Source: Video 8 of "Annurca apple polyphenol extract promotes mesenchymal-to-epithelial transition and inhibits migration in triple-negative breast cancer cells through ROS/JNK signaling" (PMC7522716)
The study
The authors culture two human triple-negative breast cancer cell lines, MDA-MB-231 and MDA-MB-468, scratch the confluent layers with a pipette tip, film the gap with or without APE, and test what the extract does to cell migration and to related proteins and cell shape.

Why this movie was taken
It is one of a dose series in MDA-MB-468 cells (untreated, 100, 200 and 300 µM catechin equivalents of APE); this one is the highest dose, 300 µM. The layer was washed after scratching and APE was added in the medium. Phase contrast, 5× objective, no fluorescent marker; single panel, one field of view, with the cell-free wound running top to bottom between two cell sheets. Kept at 37 °C and 5% CO2. One frame every 20 min; the printed clock runs from 00:00 to 28:00 h:m. Scale bar 200 µm.

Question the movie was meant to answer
With this dose of APE present, what happens to the cell-free area and the cells at its edges over time, for comparison with the untreated and lower-dose movies?

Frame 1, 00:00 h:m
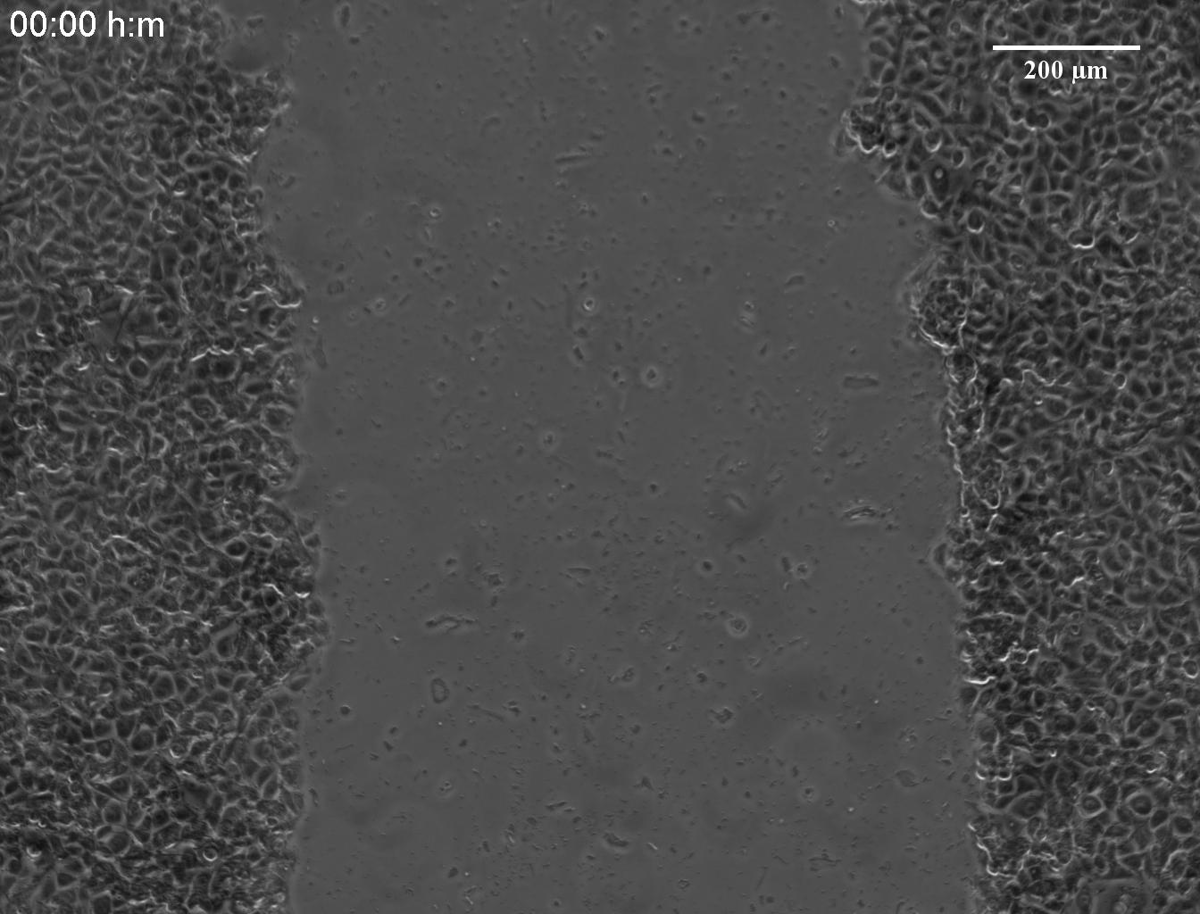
MDA-MB-468 cells are triple-negative breast cancer cells that keep a largely epithelial habit, growing as a cohesive, packed sheet. When a scratch removes their neighbours, cells at the new margin normally lose contact inhibition on one side, push out actin-driven lamellipodia, grip the substrate through integrin adhesions and pull the followers along through cell-cell junctions. Division can add to closure over a day, so gap area alone does not isolate motility. The experiment asks whether 300 µM catechin equivalents of APE, a polyphenol mixture, changes that response. Slower closure could come from weaker protrusion or adhesion, altered signalling, or toxicity, and the look of the cells should help separate these.

At time zero, both sheets are confluent mosaics of small polygonal cells, and roughly 750–920 µm of bare substrate separates them. At least one far larger, flat cell, at least 75 µm across, already sits deep in the right sheet; it is probably a giant, perhaps polyploid, cell that predates the treatment. The margins are freshly torn: in places cells are heaped or folded back into bright-rimmed clumps, especially along the right-hand sheet, probably pushed there by the tip. I see no broad, flat lamellipodia reaching into the wound, so migration has not visibly begun. The gap holds only scattered fragments, probably debris or residues left by the scraped cells, and the sheets show no widespread rounding or detachment, so they start essentially intact.

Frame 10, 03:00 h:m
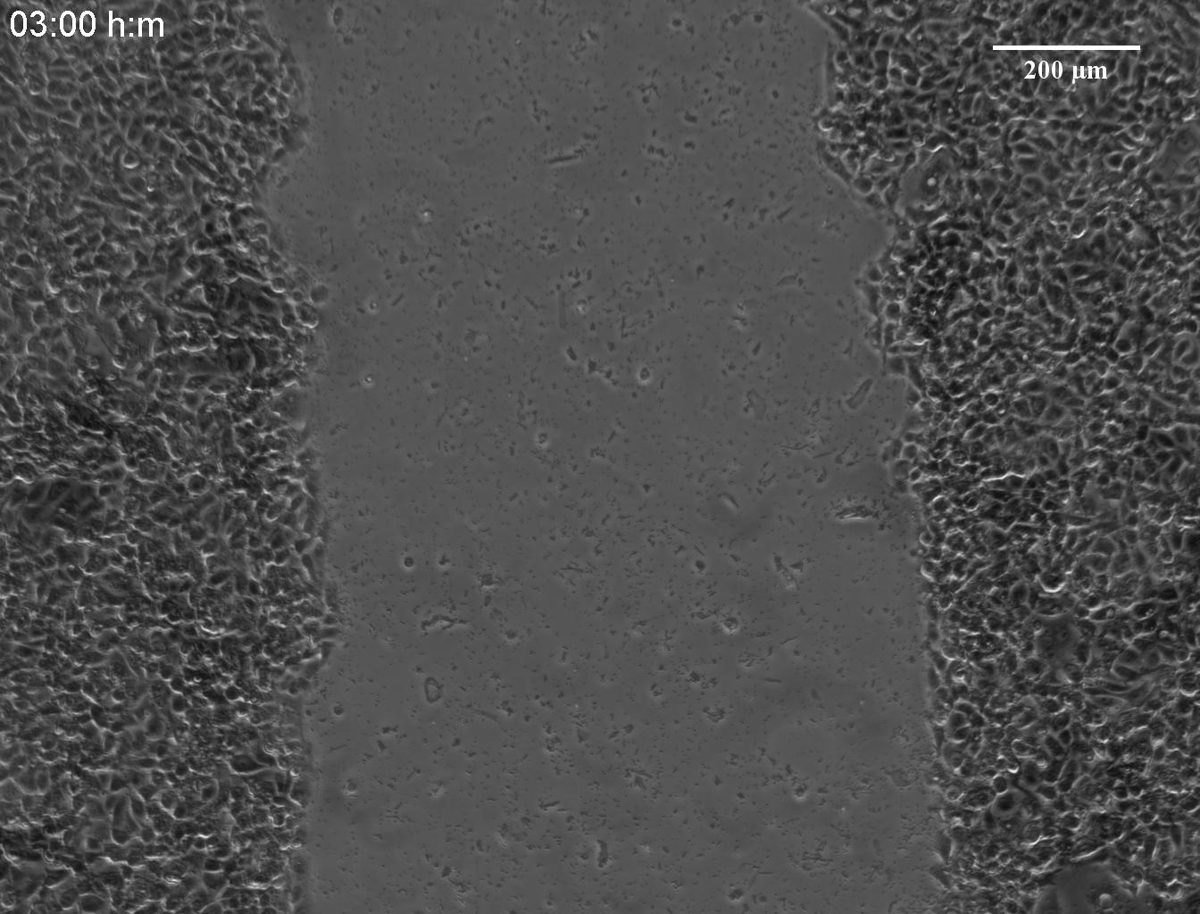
The sheets have begun to close the wound as a cohesive front, so this dose of APE has not blocked the initial response. Measured against debris on the substrate, much of the left margin has moved in about 15–30 µm and most of the right margin about 20–55 µm, narrowing the gap to roughly 700–870 µm. On the right, the heaped clumps give way to a smoother row of cells, probably as folded cells regrip the substrate and spread. Part of this early gain is therefore likely recoil and re-spreading rather than sustained crawling. Much of the smoothing, and up to about 17 µm of the right margin's gain, appears in the single 20 min step at 01:20–01:40, when focus also changes, so some of it may be thin edge that was already there.

Marginal cells have only a narrow, thin fringe in places, probably short lamellipodia. No leader fingers or single cells break away, which suggests that junctions still hold the front together. Division is unlikely to explain much movement in three hours. The cells look more compact and bright-rimmed, but the same focus change prevents me from calling this contraction or toxicity; I see no widespread detachment.

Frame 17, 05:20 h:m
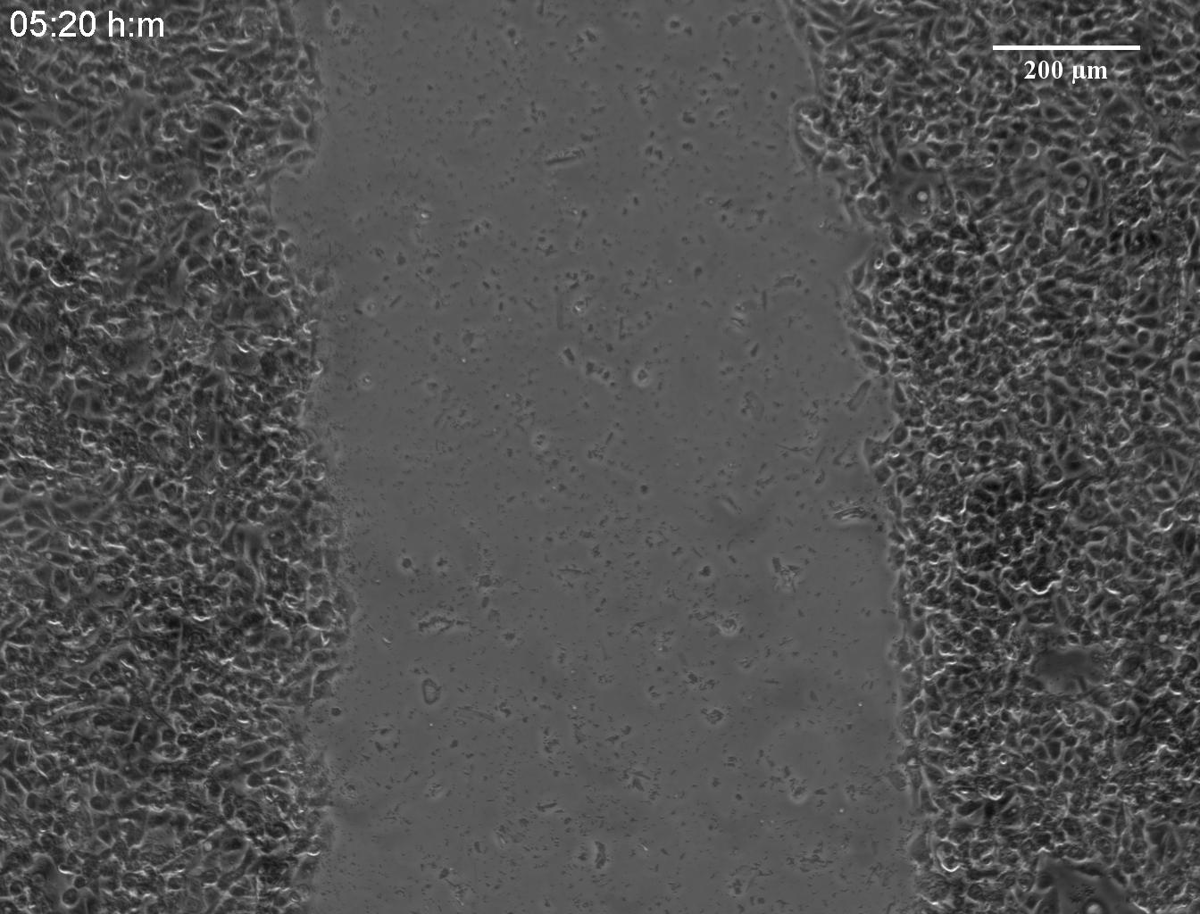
Both sheets keep crawling inward as cohesive fronts, the right one slightly faster. Measured against debris that stays put on the substrate, the right margin gains about 20–35 µm in 2 h 20 min (roughly 8–15 µm/h) and the left about 15–30 µm, leaving a gap of about 650–820 µm. The right edge has not slowed noticeably since the first three hours. Recoil and re-spreading should fade, so this steadiness favours active migration there, although the heaped cells may still be unpacking.

The deep notch in the right margin travels inward with its flanks and stays about as deep as before. Tension along the edge or crowded followers would be expected to fill such a recess, so neither has visibly done so yet. Front cells show only narrow fringes, some lying lengthwise along the margin, without leader fingers or escaping cells, so junctions probably still hold.

There is still no widespread rounding or detachment, arguing against overt toxicity so far. Whether APE is slowing this pace needs the untreated movie.

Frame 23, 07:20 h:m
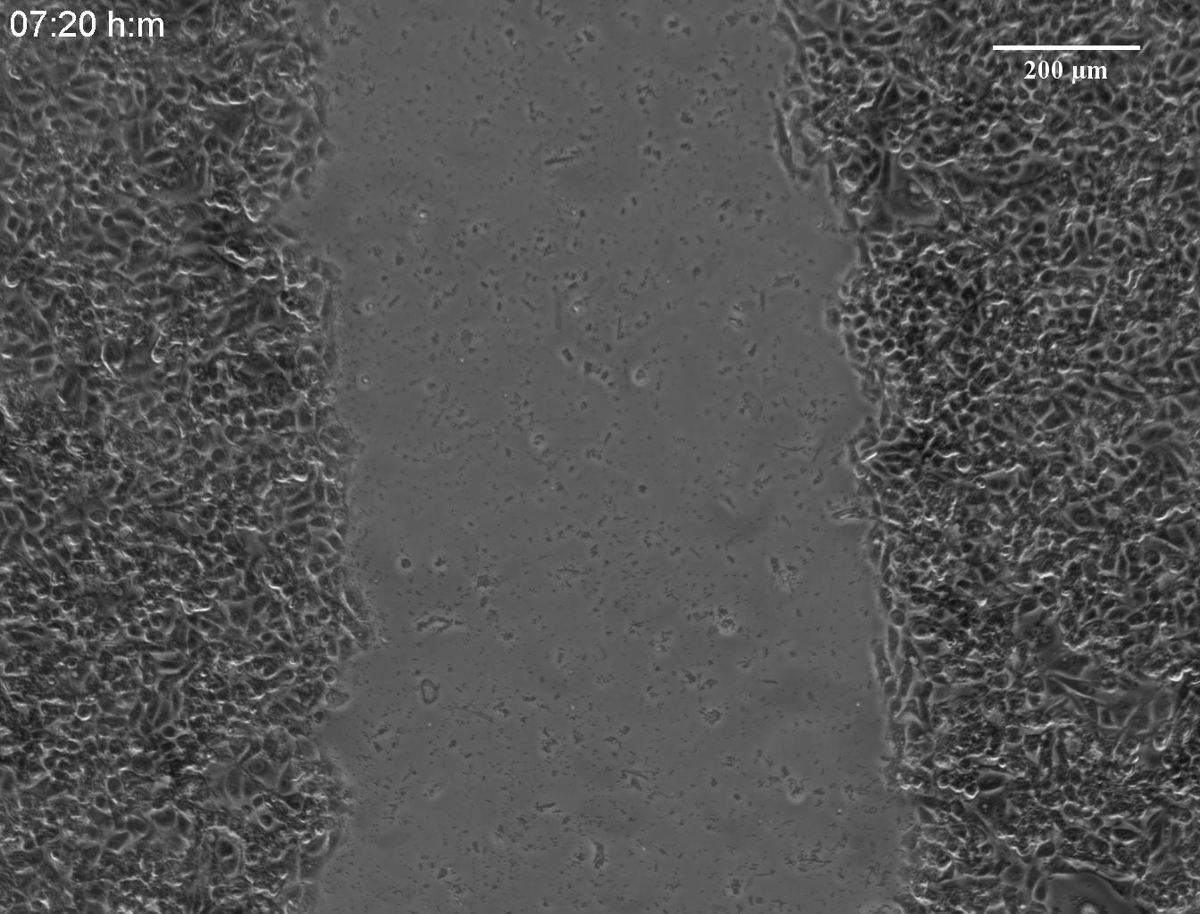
Both sheets keep advancing as joined fronts, so motility persists past seven hours at this dose. Over 2 h, much of the right margin gains about 15–30 µm and has reached residues that lay ahead of it. The left gains more unevenly, from almost nothing to about 40 µm, and no longer clearly lags. The gap is now roughly 620–800 µm. Such local differences probably reflect variable protrusion, adhesion and follower push: a blunt bulge moves ahead on the left while cells just below it barely move, yet no slender leader finger forms.

Some front cells on the right lie stretched along the edge, consistent with tension along it, though actin cables cannot be seen. Just behind the notch, a smooth, flat area bordered by elongated cells is one very spread cell, not bare or torn sheet: it carries a single bright, round body, probably a nucleolus or vacuole, and can be followed from the first hours. At about 60–70 µm across against some 20 µm for its neighbours, it may be polyploid, and its early presence argues against APE having produced it. Most cells remain packed and attached, so widespread toxicity is still not apparent.

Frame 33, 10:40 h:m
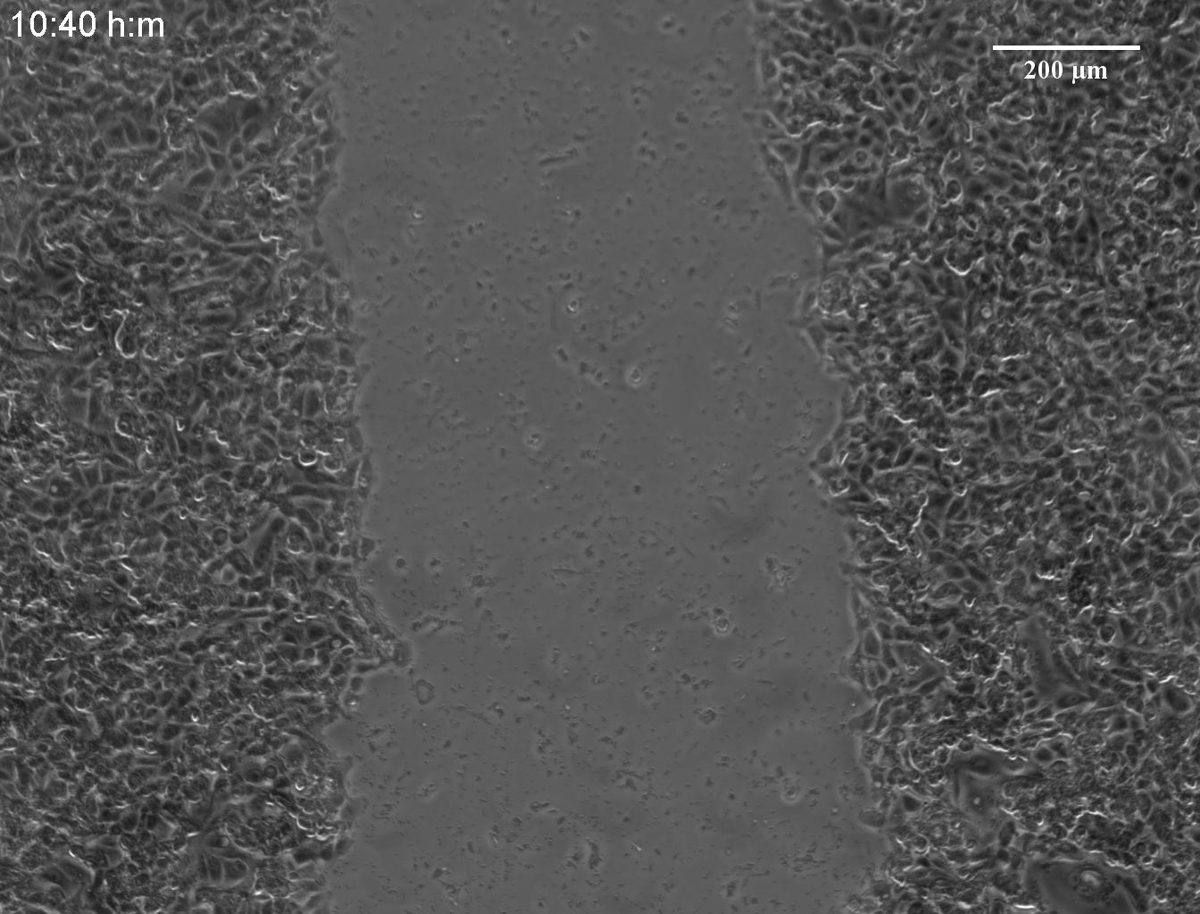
Both sheets keep migrating collectively at roughly their earlier pace, so ten hours of APE at this dose has not stopped them. Relative to fixed debris, the right margin gains about 25–45 µm in 3 h 20 min (8–13 µm/h) and the left about 15–50 µm, leaving a gap of roughly 570–730 µm.

The left bulge sharpens into a broad-based wedge while the cells just below it lag, and a blunt bulge grows midway down the right margin. Local differences in traction or follower push could cause this; the front still sheds no single cells, so junctions probably hold.

The spread cell behind the right front moves forward with its neighbours, so it is carried in the advancing sheet. Deep in the lower right sheet, a still larger flat cell, well over 100 µm long with a bright round inclusion, has kept its place since the start, so it is a resident giant cell rather than sheet thinned by pull. Other flat patches in both sheets may be similar cells or thinning. Division and death cannot be scored reliably here. The sheets remain attached without widespread rounding, giving no clear sign of toxicity.

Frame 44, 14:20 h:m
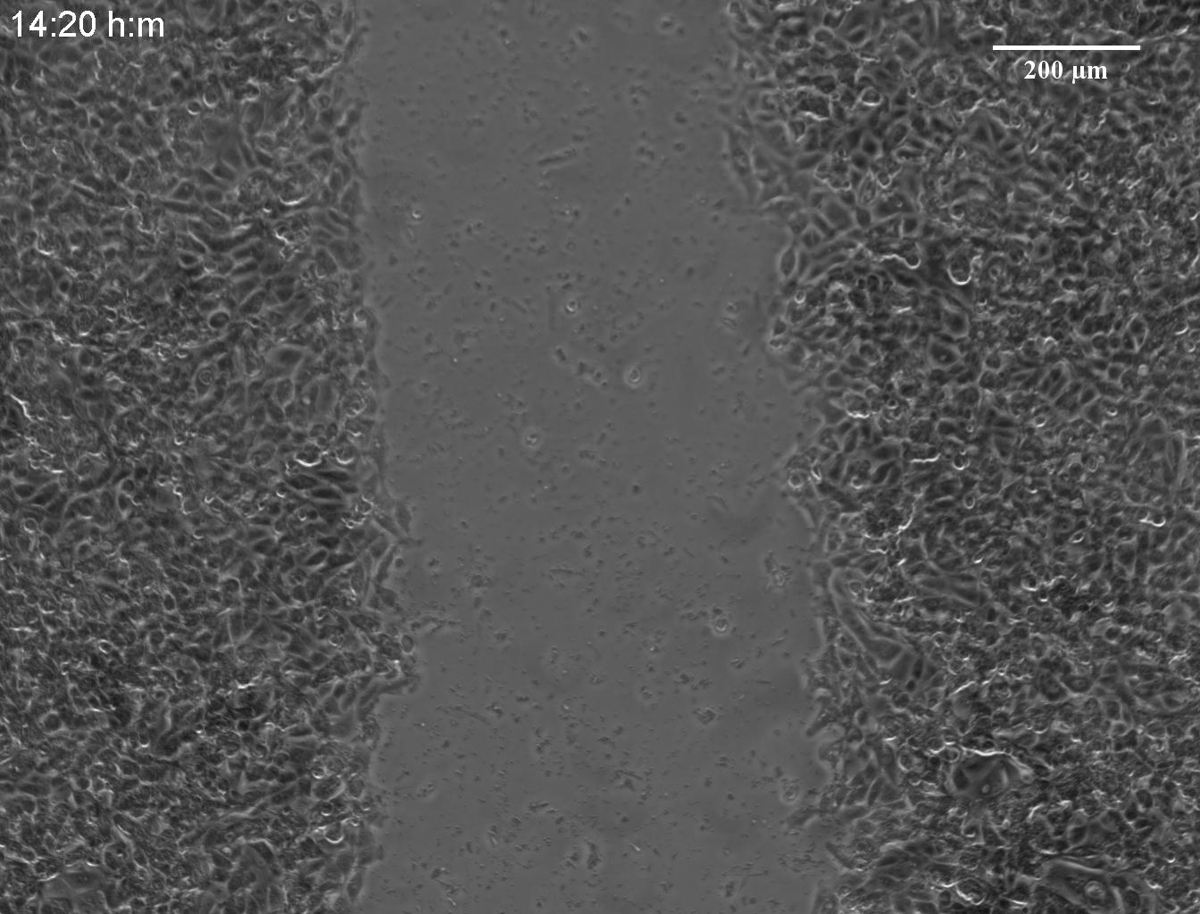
Both sheets still migrate as joined fronts beyond 14 hours in APE, with no overall slowdown. Relative to fixed debris, the right margin gains about 25–75 µm in 3 h 40 min (7–20 µm/h), most in its lower part, and the left about 10–60 µm, narrowing the gap to roughly 500–620 µm.

The tip of the left wedge barely advances while the cells above and below it gain ground, so its flank above straightens and its lead shrinks without disappearing. Junctional coupling and edge tension probably restrain the tip while followers fill in. The notch in the upper right margin now becomes shallower too, from roughly 80 to 60 µm, another sign that lagging cells catch up.

Behind the lower right front, cells become long and oblique or parallel to the margin, consistent with stretching within a connected sheet. The spread cell behind the upper right front becomes hard to tell from the outlined cells that now crowd around it, and some deeper patches shrink; cell rearrangement or contraction of spread cells could explain this. The giant flat cell deep in the right sheet persists. No cells break away, and widespread rounding or detachment remains absent.

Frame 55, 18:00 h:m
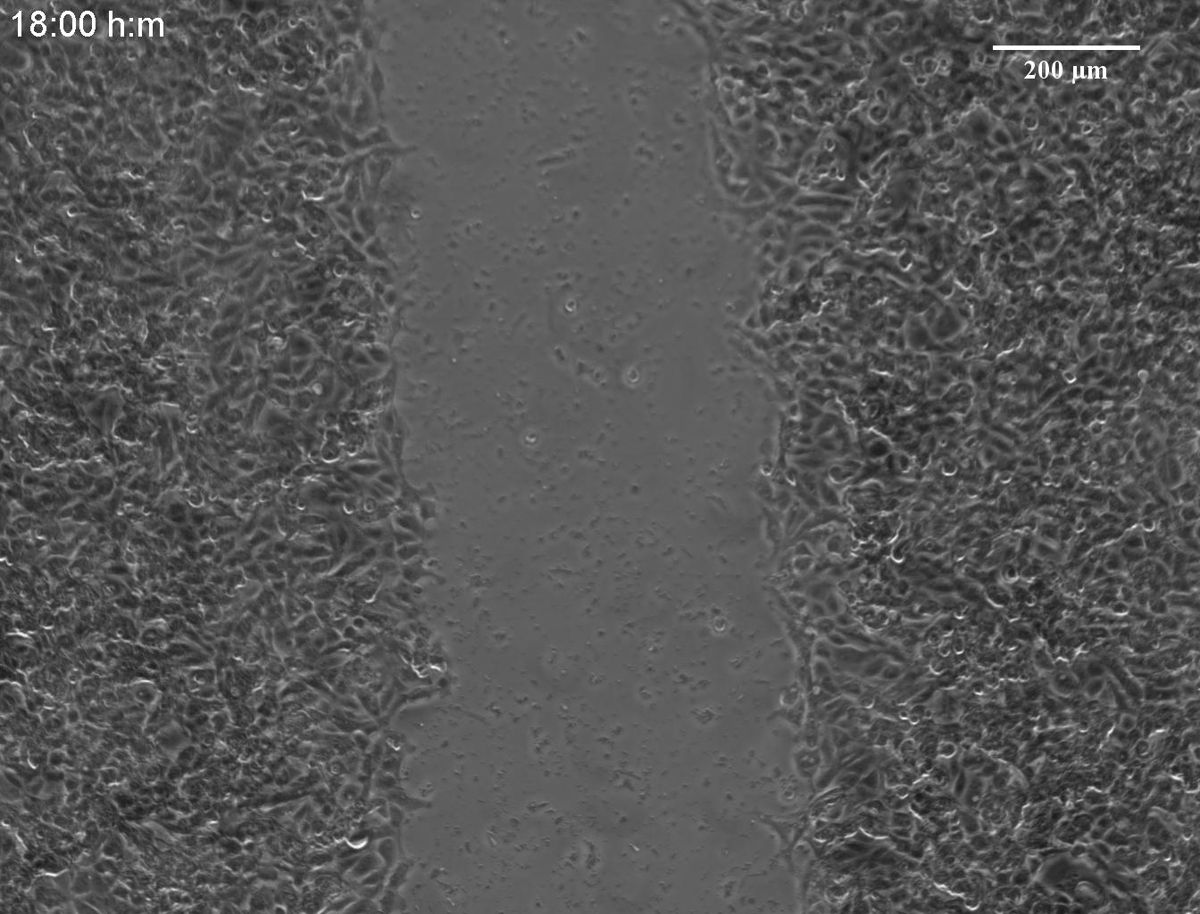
Both sheets are still migrating collectively at 18 hours, so APE at this dose has not stopped motility. Relative to fixed debris, the left margin gains about 30–50 µm and the right about 25–55 µm in 3 h 40 min (roughly 7–15 µm/h each), leaving a gap of about 450–540 µm. The right front has moved over residues that lay just ahead of it, so they were no lasting barrier.

The left wedge advances again, now with a pointed tip, and a short, thin process appears higher on that margin. At the lower right margin, one edge cell leads by most of a cell length and becomes star-shaped, with several pointed processes, while a narrow neck ties it to the sheet. Such cells are probably probing and gripping the substrate ahead of neighbours that hold them back.

Behind the lower right margin, cells look larger and flatter than the packed ones deeper in, so spreading probably contributes to the gain; division may too, but cannot be scored. The large smooth patch there breaks up among outlined cells. No cell clearly breaks away, and widespread detachment remains absent.

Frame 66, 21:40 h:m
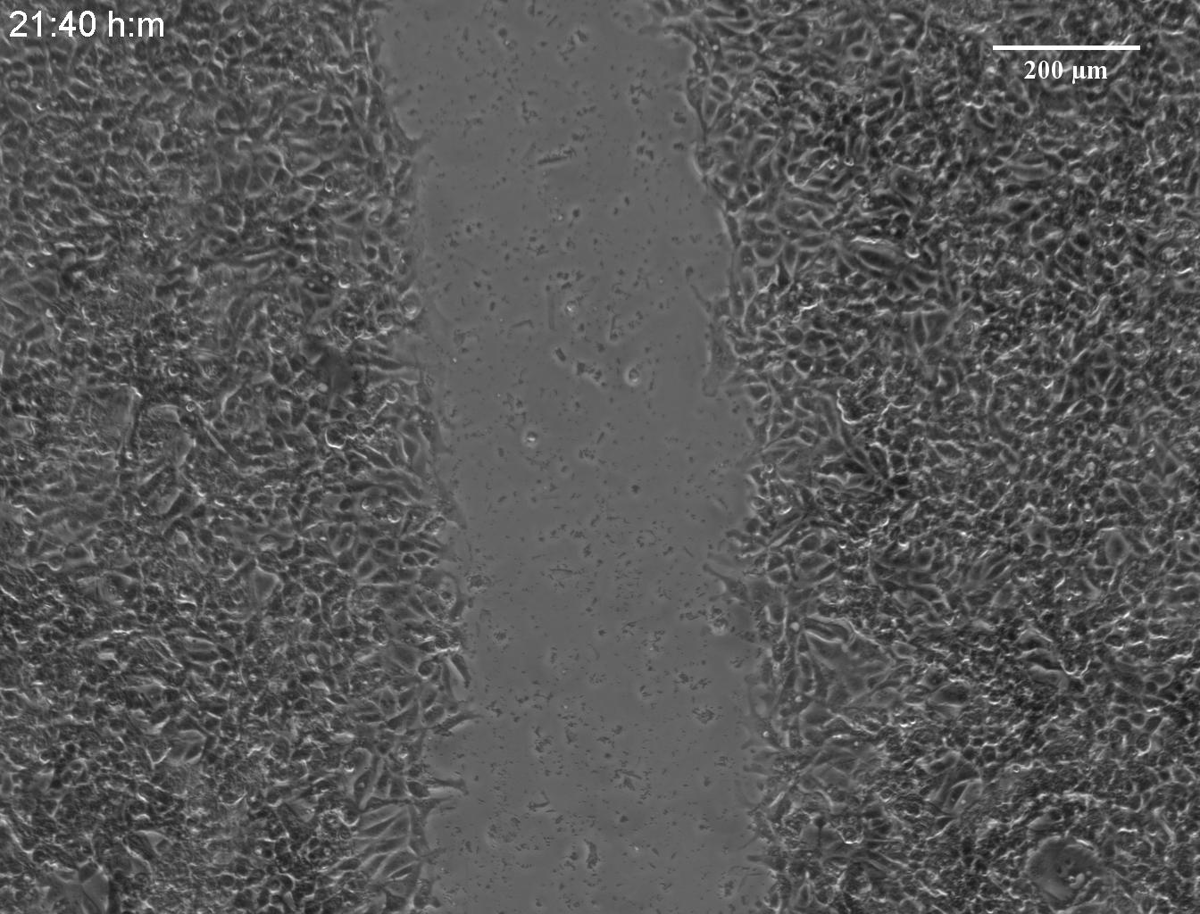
Both sheets keep migrating as joined fronts past 21 hours in APE, but the pace may be starting to ease. Relative to fixed debris, the left margin gains about 15–50 µm and the right about 15–60 µm in 3 h 40 min, leaving a gap of roughly 380–450 µm. Up to 21:20 the gap narrows at about 15 µm/h, against some 21–22 µm/h before; a further 20 µm or so appears in the last 20 min, just when focus sharpens and thin cell edges become visible, so that step cannot be read as a burst of movement.

On the left, the sheet catches up around the short process seen at 18:00, and cells above the wedge draw nearly level with it, so followers again fill in behind local leads. On the right, the sheet likewise draws level with the star-shaped cell of the lower margin. New pointed processes extend from the lower left margin, where the front cells look large and elongated toward the wound, and from one site midway down the right. These probably mark traction by individual edge cells, but none separates from its neighbours, consistent with intact junctions.

The sharper outlines at the end come from the focus change and are no evidence of altered cell shape. Widespread detachment is still absent; slowing by APE remains a question for the untreated movie.

